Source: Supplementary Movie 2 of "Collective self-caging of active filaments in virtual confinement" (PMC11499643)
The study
The authors place the filamentous cyanobacterium Oscillatoria lutea (SAG 1459-3) in liquid medium in a 35 mm Petri dish, project light patterns of different shapes onto the bottom, and study how single filaments and whole populations behave. They compare this with simulations of active flexible filaments.

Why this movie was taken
It is the basic population experiment with a circular light patch. Single panel, transmitted brightfield, 4x objective, no stain; filaments (about 5 µm wide, roughly 0.2 to 2 mm long) look dark because they absorb light. The bright disk is white light passing a hole in a green filter; the surround gets about 20% of the intensity, mostly green, which the bacteria hardly absorb, so it is effectively dark to them. There is no physical wall at the disk edge. Late in the recording (at 21 h in the matching figure) the mask is removed. Images were taken every 60 s; playback is 1440 times real time. Clock in hh:mm, 00:00 to 23:18. Scale bar 1 mm.

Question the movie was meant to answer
How are the filaments distributed and oriented over time while the light patch is on, and after the mask is removed?

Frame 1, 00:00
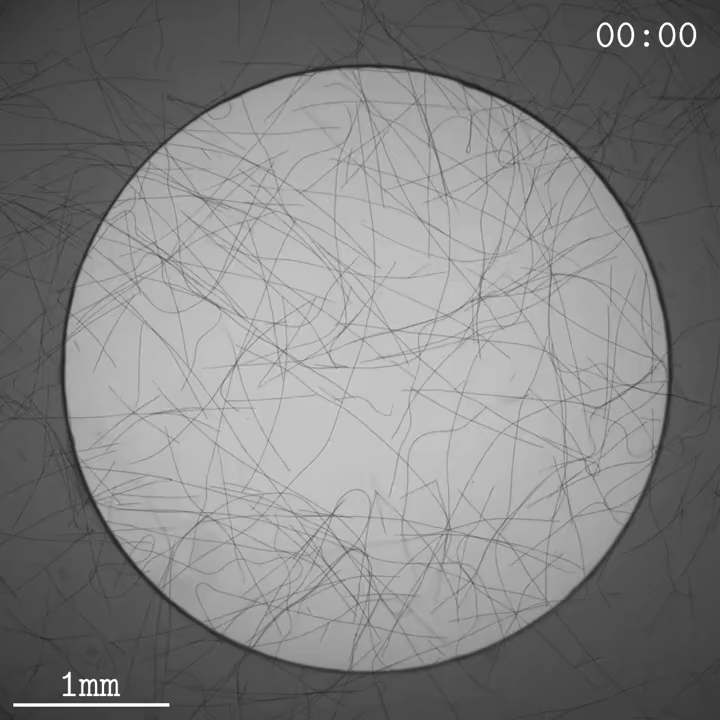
Each dark line is one Oscillatoria filament, a single-file chain of photosynthetic cells whose pigments absorb the transmitted light. Such filaments have no flagella. They glide along their long axis on a surface at micrometres per second (about 3 µm/s in this strain [PMC11578882]), and they can reverse so that either end leads. The motor is still debated: force measurements on this strain favour adhesion to the surface as the drive, with secreted slime as the lubricant [PMC11178357]. In the study's single-filament recording, O. lutea filaments that glide from light into dark back out again (the scotophobic response), so they need not steer toward light to stay in it. The experiment asks whether this individual decision at a purely optical boundary, combined with filament bending and contacts between neighbours, can gather and order a population.

At the start, the population shows little sign of having responded to the patch. Filaments lie at many angles and cross freely, which suggests they can slide over one another, with only a few loose bundles. They are spread unevenly through the disk, which is about 4 mm wide and so longer than any filament, and many also lie in the surround. Several straddle the edge with no bend there, as expected if nothing physical blocks them. Most are gently curved and a few form hairpins or loops, so the chains are flexible. Motion cannot be judged from one frame.

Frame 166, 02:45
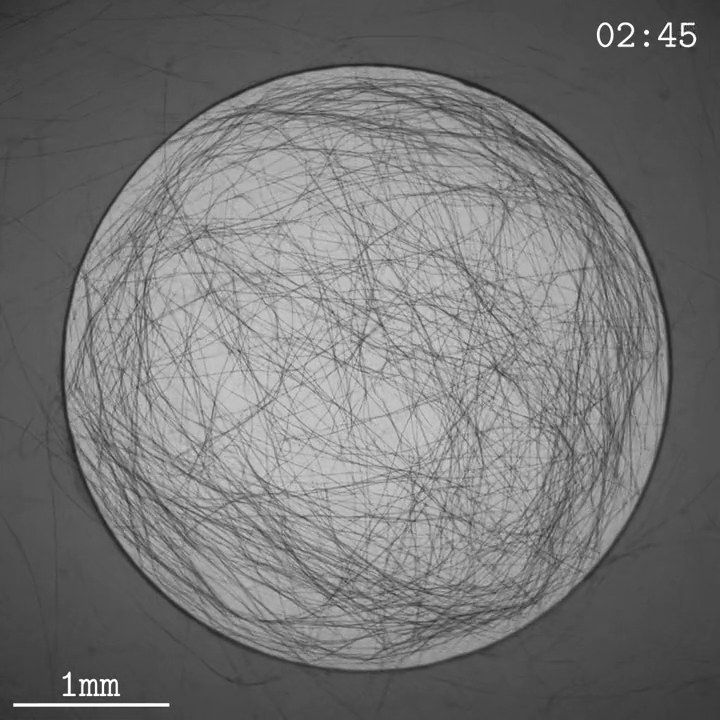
The light patch is now acting as a trap: filaments cover about three times more of its interior than at the start, while the surround, seen in the same dim light, has lost more than half of its filaments. Gliding must supply this increase, since cyanobacterial growth is far too slow for such a rise in under three hours. Filaments probably enter from the dark freely but reverse when they glide out of the light, so few now straddle the edge. Reversals themselves cannot be followed at this spacing.

Gathering and ordering overlap, but in different places. The interior filled with filaments crossing at all angles, was densest at about 02:24, and is still a criss-crossed mesh. Near the rim, filaments began to lie along the boundary from about 00:30, while they were still sparse there. Loose bands were visible by about 01:00 and have since thickened into a patchy, nearly complete ring roughly parallel to the edge. There is no wall to deflect them, and in the study's single-filament recording filaments that enter the dark retrace their path without turning. Steering by individuals is therefore unlikely. Contacts probably build the alignment, since O. lutea filaments that meet at shallow angles sometimes turn to follow one another and otherwise cross [PMC11578882].

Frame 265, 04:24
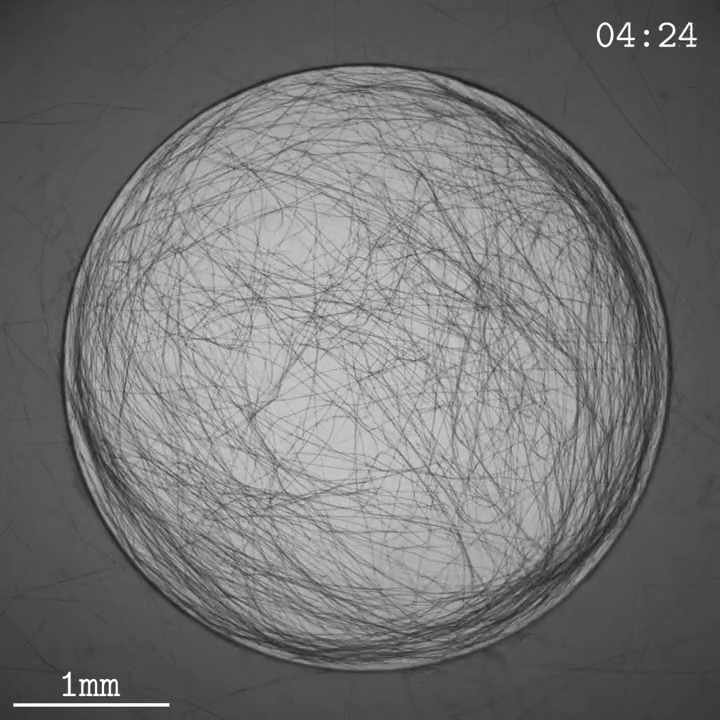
The filaments are now packing against the light boundary, turning the loose ring into a narrower, denser and better aligned band. The surround was already sparse, so most of this gain probably comes from filaments already inside the disk. At 02:45 the bands were broad and often set back from the edge. From about 03:00 they moved outward and tightened steadily, and by 04:09 filaments lay side by side in dense, curved bundles, thickest along the right and lower rim, with only a narrow, sparsely occupied strip outside them.

A filament gliding tangentially seldom meets the dark, so it should reverse less and stay at the rim longer than one heading straight out. Bending lets it follow the curve, while close neighbours or shared slime may hold it there; neither is resolved here. The interior still holds a criss-crossed mesh, sparser in places and rearranged throughout, so these filaments remain motile and capture at the rim is incomplete.

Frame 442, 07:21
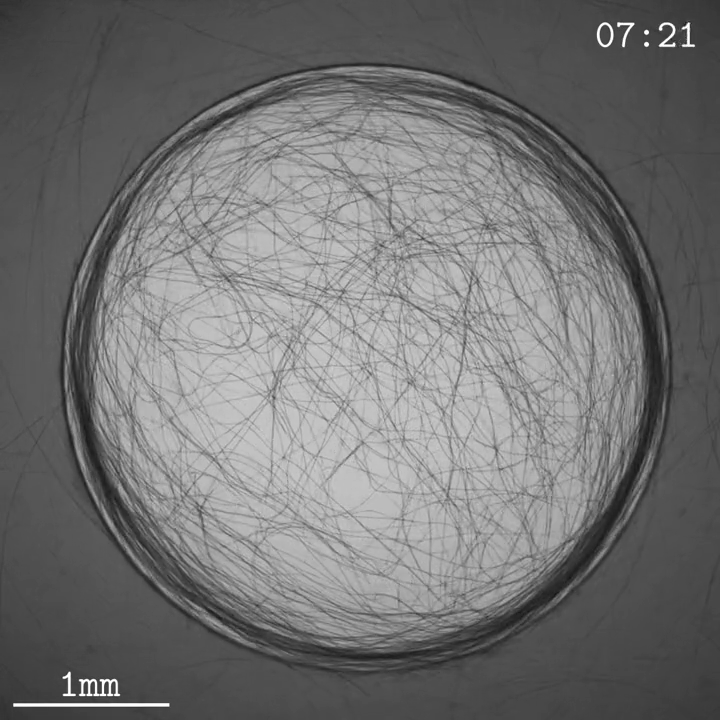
The population is shifting from the interior into a compact, continuous ring of filaments along the light boundary. The surround stays sparse, so recruitment from inside the disk remains the best explanation. The ring first condensed along the right and lower rim, by about 05:24; the left side followed around 06:20, and by 07:21 the upper rim had filled in, though less densely. The looser sheath of roughly tangential filaments on its inner side thinned meanwhile, so those filaments were probably drawn into the ring.

Filaments in the band now lie too close to separate, while interior bundles and loops keep forming and dissolving, so the rim holds filaments far longer than chance crossings do. Fewer reversals along the tangent probably start this retention, and contact or shared slime may strengthen it. Whether ringed filaments still glide along the band is not resolved. The remaining interior mesh still crosses at many angles, so order is confined to the rim.

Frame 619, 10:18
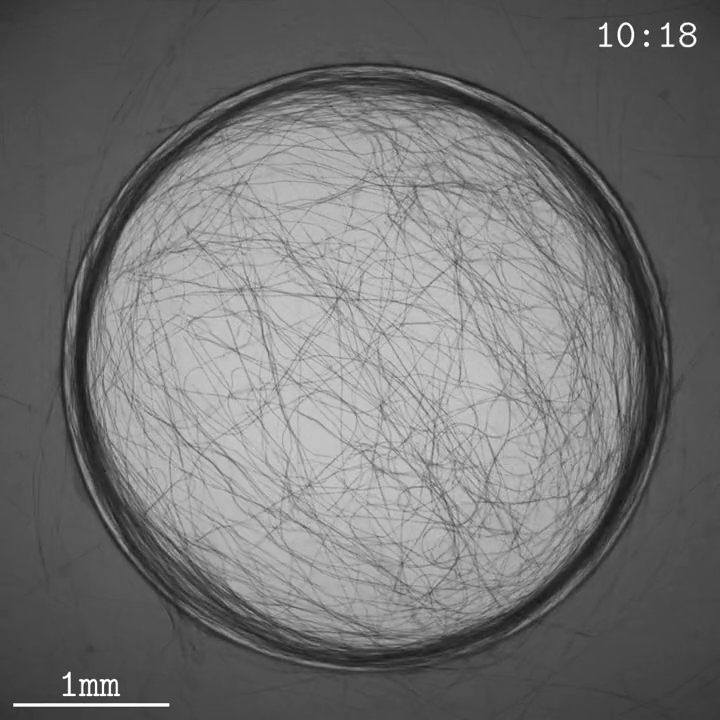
The ring is now filling in and becoming even around the whole light boundary, but far more slowly than it formed. The weakest stretch, the upper rim, gained most: between about 08:51 and 10:18 its loose strands condensed into a dark band nearly matching the flanks. The left band also became more compact, while the lower left still has loose bundles on its inner side. Darkening here probably means more filaments side by side and stacked, since their pigments absorb the light; growth over ten hours could contribute a little.

The interior mesh has thinned only modestly and still reorganises completely between observations, with bundles dissolving and tight loops appearing near the lower right. These filaments are therefore motile, not stranded. The population may be nearing a balance in which some filaments leave the ring as others join, or capture may simply be slow; individual exchange is not resolved. The band still stays just inside the light edge, as repeated reversal at the dark would predict.

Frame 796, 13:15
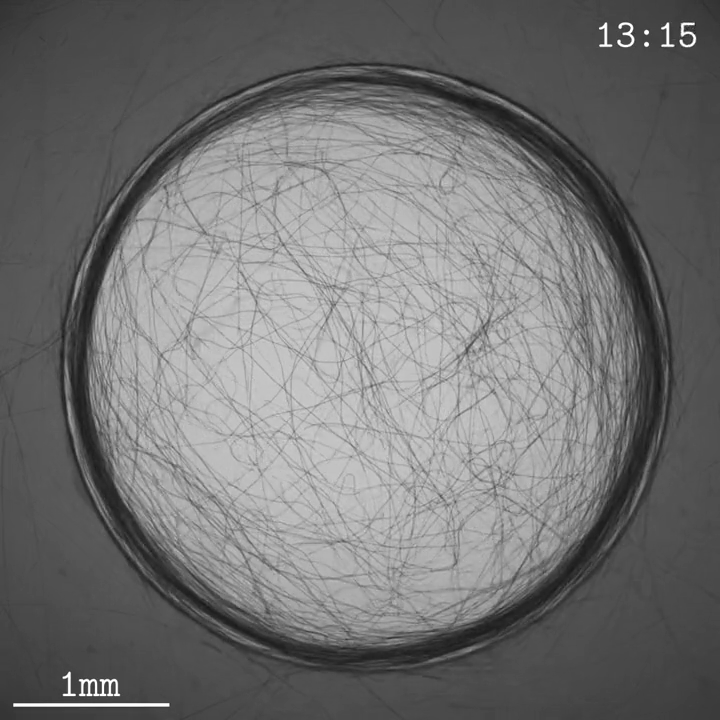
The ring now changes only slowly: it holds its place and is only slightly wider, while filaments keep draining into it from a moving interior. The main net change in the ring is along the bottom and lower left, where the loose bundles on the band's inner side have mostly tightened into it. Elsewhere the band has darkened less, and along the right flank a loose sheath of roughly tangential filaments persists on the inner side.

The interior mesh is rebuilt within each half hour, and its central part has thinned by about a fifth. At a micrometre per second or more, a filament could travel over 10 mm in these three hours, more than twice the disk's width, so slow arrival at the rim is a weaker explanation for such a gradual loss. Filaments probably also leave the ring, or turn back before joining it, so that only a small net flow remains, though frequent reversals could keep some from reaching it. A short, dense bundle right of centre is new and probably transient, like earlier ones. Contact alone therefore does not seem to produce lasting order away from the light boundary.

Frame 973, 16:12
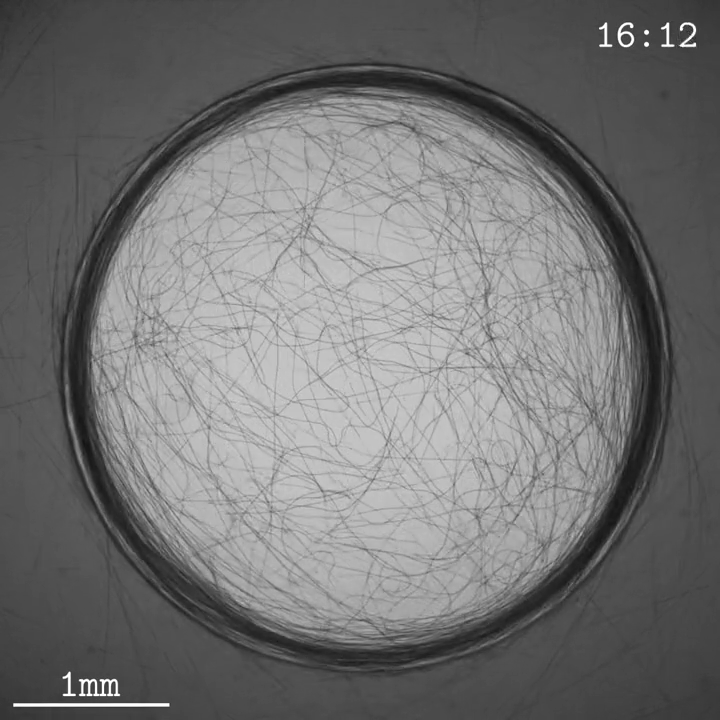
The ring still gains slowly at the interior's expense, with compaction at the rim and continual turnover inside. Along the top and upper right, loose filaments inside the ring have thinned while the band beside them has become darker and more even, so some were probably drawn in. The whole interior mesh has thinned by nearly a fifth over these three hours. The right flank still keeps its loose tangential sheath, and the ring has not moved.

The dense bundle right of centre was gone by 13:45, confirming it was transient. Looser tangles then formed and rearranged on that side, most clearly from 14:45 to 15:42, and a small knot has now appeared near the left rim. Crossing filaments probably catch on one another briefly, then glide free because nothing there holds them aligned. The few filaments in the surround also change position, so the dim light has not stopped them gliding; whether they escaped the disk or have yet to find it is unresolved.

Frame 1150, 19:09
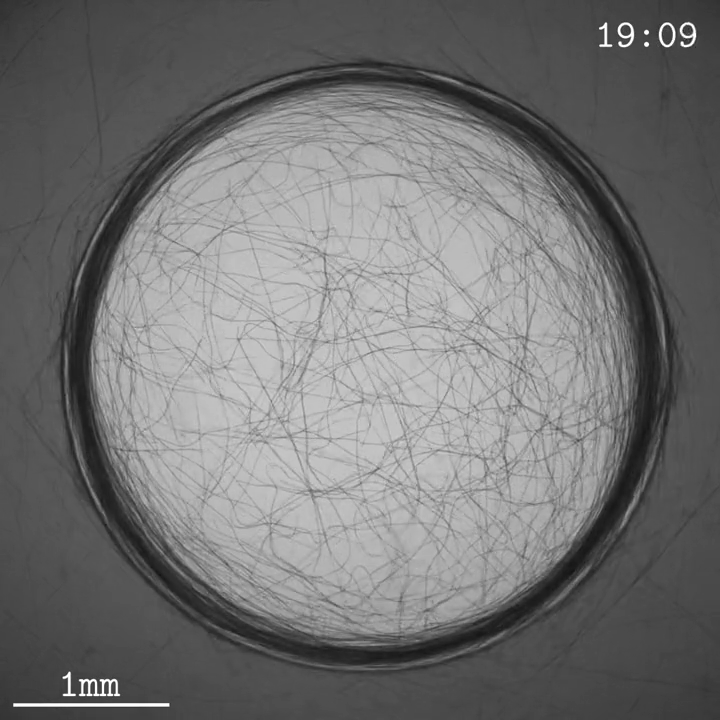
The ring has kept its position and approximate width for another three hours, while the interior filaments keep gliding and rearranging. The mesh has thinned by only about a tenth, less than in the previous three hours, so the net flow into the ring is small but has not stopped. The small knot near the left rim had loosened by about 17:12. Tangles on the right side also form and break up between observations, so contact still produces only passing clusters there.

The inner edge of the ring is less settled than the band itself. Loose, roughly tangential filaments are again spread along the top and upper right, and the band at the top is slightly paler than at 16:12, so part of the earlier thinning was probably a fluctuation rather than lasting capture. They may be filaments peeling off the band or interior filaments turning along the rim, which would fit exchange between ring and mesh, but individual paths are not resolved. The band's persistence does not show whether the light boundary must keep maintaining it, or whether entanglement and slime could now hold it without that boundary.

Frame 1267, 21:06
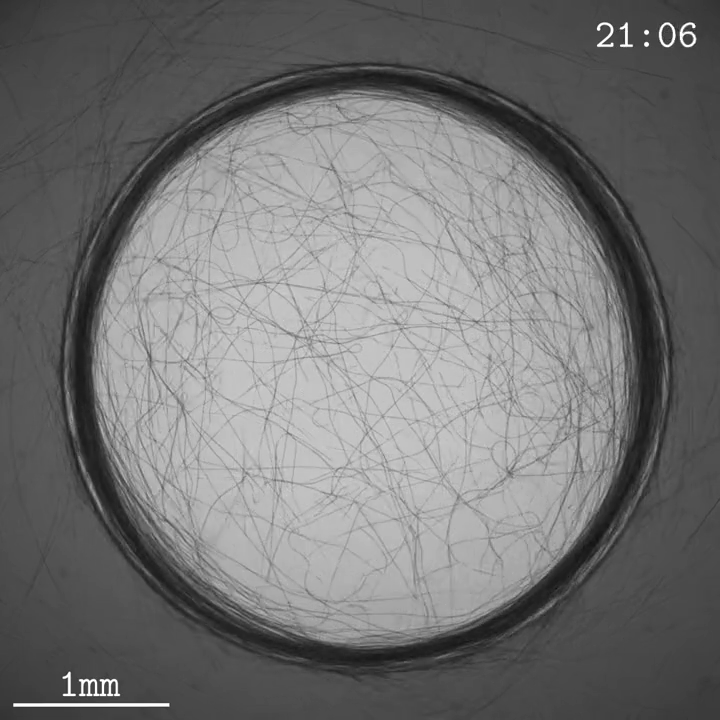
The patch remains lit at 21:06, so this is probably close to the population's last confined state before the mask is removed, and the interior is still draining. Since 19:09 the mesh has thinned by about another fifth, most in the centre. The ring keeps its position and width, and the loose tangential filaments along the top and upper right have thinned again, mostly by about 20:27, while the band at the top and upper left darkened, so some were probably drawn in. Having thinned, returned and thinned again, this inner layer probably exchanges filaments with both ring and mesh. A dense tangle near the right rim at 20:09 had largely dispersed by 20:45, so contact again gave only a passing cluster.

In the dim surround, more filaments now lie beyond the upper left rim than at 19:09, some reaching the band. They may be newcomers gliding in from elsewhere in the dish or filaments that failed to turn back; their paths are not resolved. Either way, the optical boundary remains permeable, and the ring persists although a few filaments can cross it.

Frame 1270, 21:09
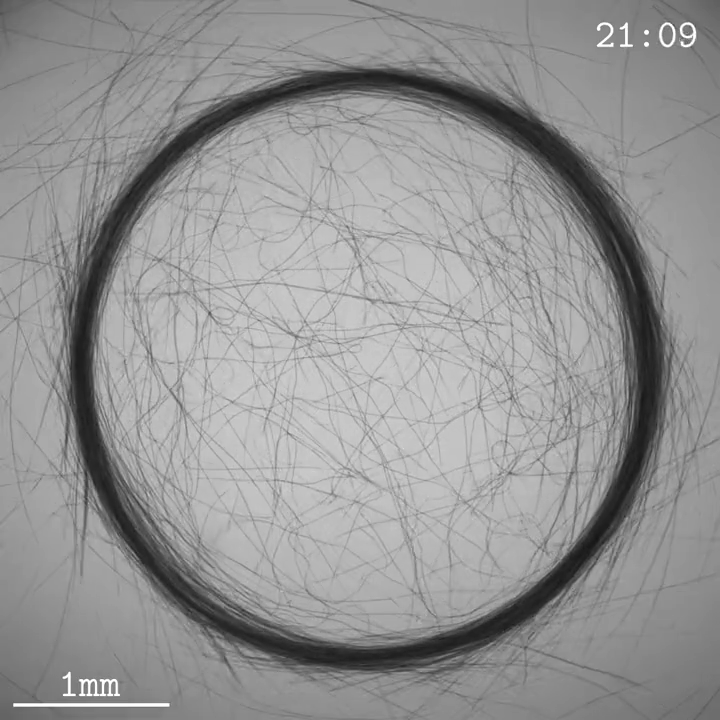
With the mask removed, the optical boundary is gone and filaments have begun gliding out of the ring within three minutes. All around its outer side they leave as a shallow-angled fringe. The clearest case is a straight bundle at the lower left that runs out along the tangent for about 0.6 mm, where none was visible at 21:06. That implies roughly 3 µm/s or more, which fits the 3.0 ± 0.7 µm/s measured for this strain elsewhere [PMC11578882]. The ring's outer filaments were therefore motile and not glued by slime, and probably left because nothing now triggers reversal. Leaving the curve also lets them straighten elastically.

The dense core keeps its place and curvature, so neighbours may slow its release, though three minutes is too short to tell. The interior mesh shows only its usual rearrangement.

Filaments far outside cannot all have come from the ring this quickly, and several beyond the upper left rim were already visible at 21:06. The far surround is still sparse now that white light shows it clearly, so most filaments really had gathered in the patch.

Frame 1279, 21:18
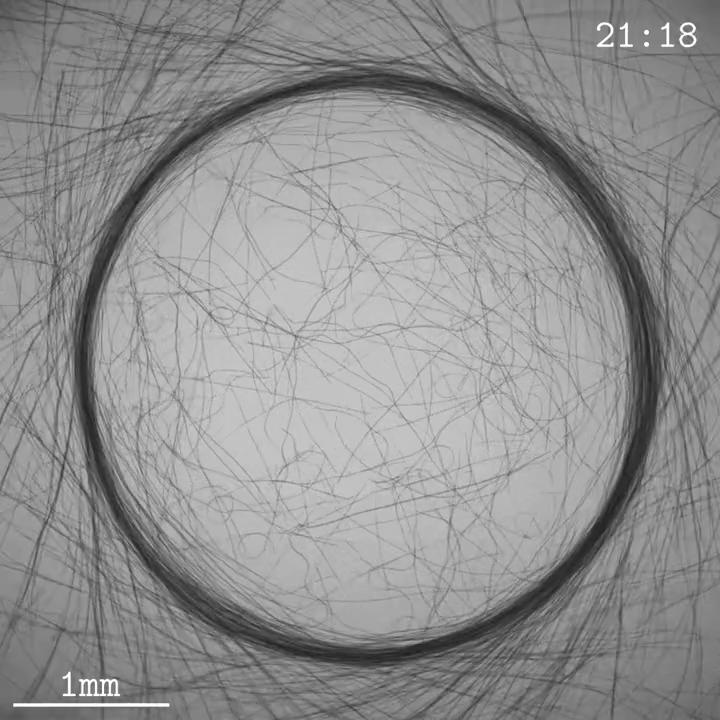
The ring is now dissolving from its outer side as its filaments glide off along tangents and populate the former dark zone. The short fringe of 21:09 lengthened into fans by 21:12, and by 21:18 long, mostly gently curved or straight filaments cross the surround. The band has become paler and narrower, most clearly on the left, its outer edge receding while its inner edge stays nearly fixed. So the light boundary had to keep maintaining the ring; slime or entanglement alone cannot preserve it.

At the lower left, fans from the left flank and from the bottom rim cross, so filaments leave in both tangential senses. The ring was therefore probably aligned without a common direction of circulation. Some leave as bundles, perhaps through neighbour contact or shared slime tracks.

The remaining core still follows the erased circle. At about 3 µm/s a free filament covers 1.6 mm in nine minutes, so crowding, continued gliding along the band or reversals probably delay its release. The interior mesh has thinned only modestly.

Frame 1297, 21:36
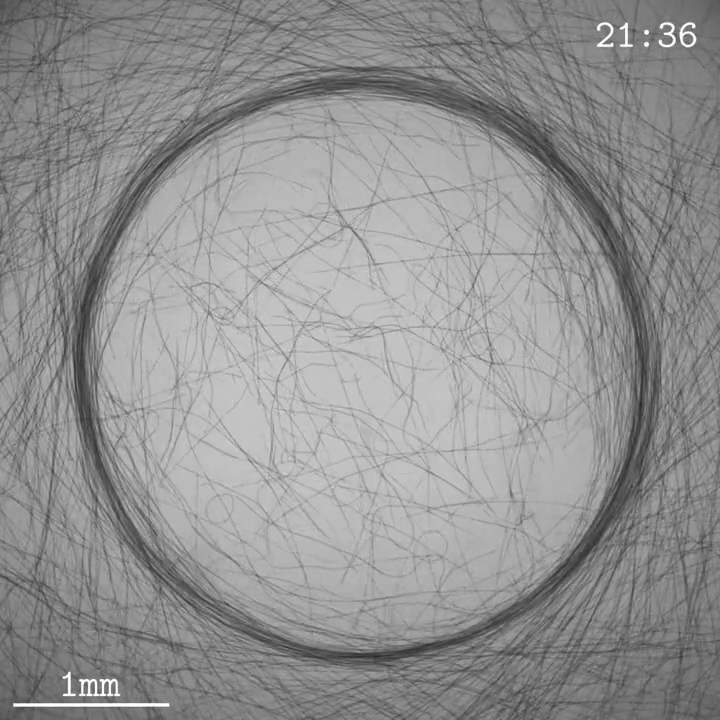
The ring is now coming apart through its whole thickness as filaments keep gliding off along tangents in both senses. Its solid core has paled and opened into separate strands, fastest until about 21:27 and more gradually since, while the surround has filled with crossing filaments.

Almost all the loss is outward, and geometry probably explains why: a filament that stops following the curve and straightens leaves along a tangent, which lies entirely outside the circle. The interior has therefore gained little, apart from more loose strands along the inner right flank by 21:36, and its mesh keeps rearranging. The ring is not a barrier either: around 21:27 an interior bundle reached across the lower right band, then cleared.

The remaining strands still trace the erased circle after nearly half an hour, when free filaments could have travelled several millimetres. Crowding, contact, slime tracks or reversals may delay their release, but evidently only delay it.

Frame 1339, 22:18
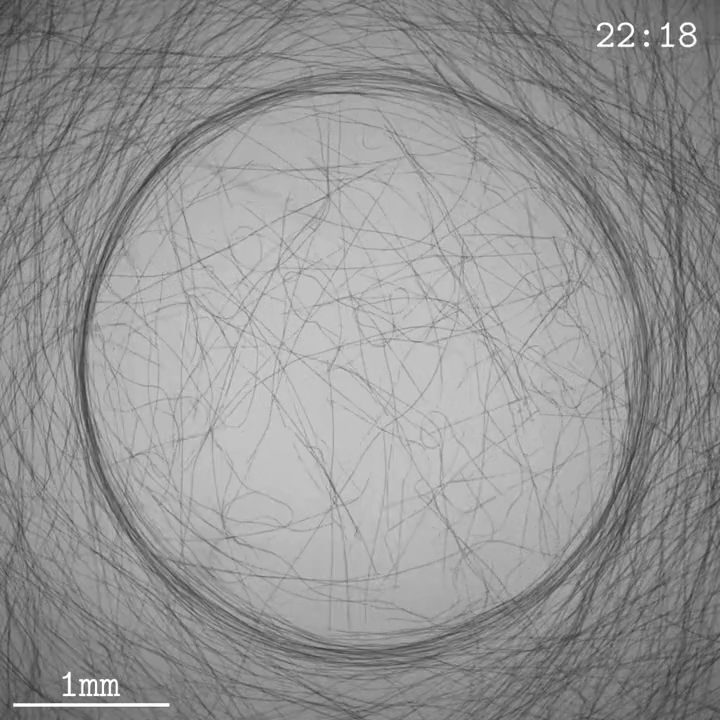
The ring is still dissolving, but more slowly: filaments have left enough room that the band is now an open set of separate strands. The upper right, the thickest stretch at 21:36, loosened clearly, splaying and paling from about 21:51 onward. The left flank instead keeps a thin, dark strand on the erased circle, so release is uneven. Contact or slime tracks may slow it there, though filaments could also be returning along such tracks.

The surround, already denser than the interior by 21:18, has kept filling, and the gain is now largest far from the rim, so the released filaments are spreading outward. Many run in loose bundles roughly along the old tangents, a trace of the ring's order. At 3 µm/s a filament could have crossed the disk about three times since the mask came off, yet the interior has thinned further. Probably few surround filaments point inward, reversals may return many along their own paths, and interior filaments that reach the rim are no longer turned back. The interior mesh keeps rearranging, so its filaments remain motile.

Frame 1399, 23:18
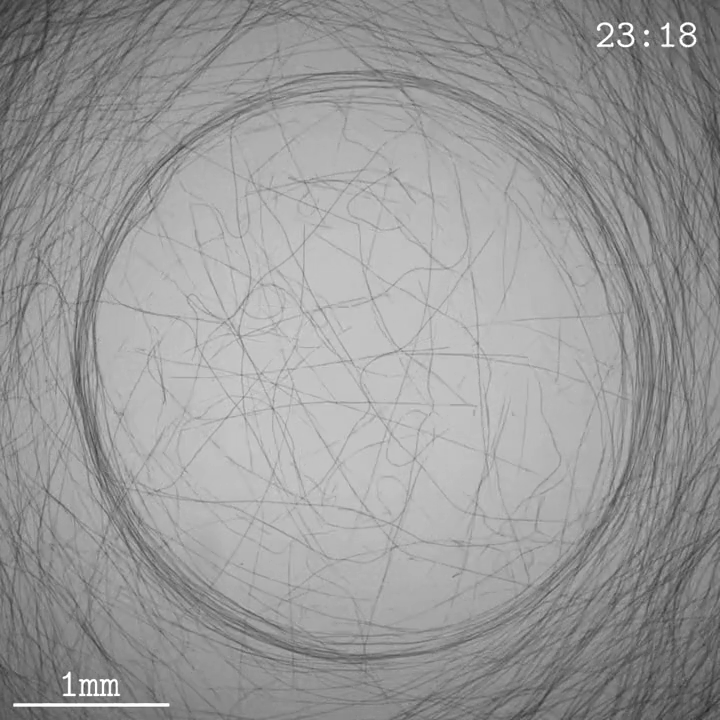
The population is now dispersing outward from the whole field it had occupied, and two hours after the mask came off the ring is a faint set of separate strands still tracing the erased circle. The band paled on all sides, and the thin, dark left strand had opened by about 22:45, so it too was only delayed. The interior mesh lost about two fifths of its filaments over this hour, and the surround next to the old rim has thinned as well, while the outer surround stays dense. Many bundles there are still roughly tangential.

At about 3 µm/s a filament could have glided over 20 mm since release, nearly twice around the ring. Because the strands are now well separated, crowding is a weaker explanation for those that remain. Filaments may be following slime tracks along the old rim, shuttling by reversal, or being replaced by others joining the tracks; their paths are not resolved. A few filaments cross the band near the left rim, so it is no barrier.

Overall, light confinement built and maintained the ring. Most of it was lost within half an hour of release, but the last of its order fades over hours, much more slowly than single filaments move.

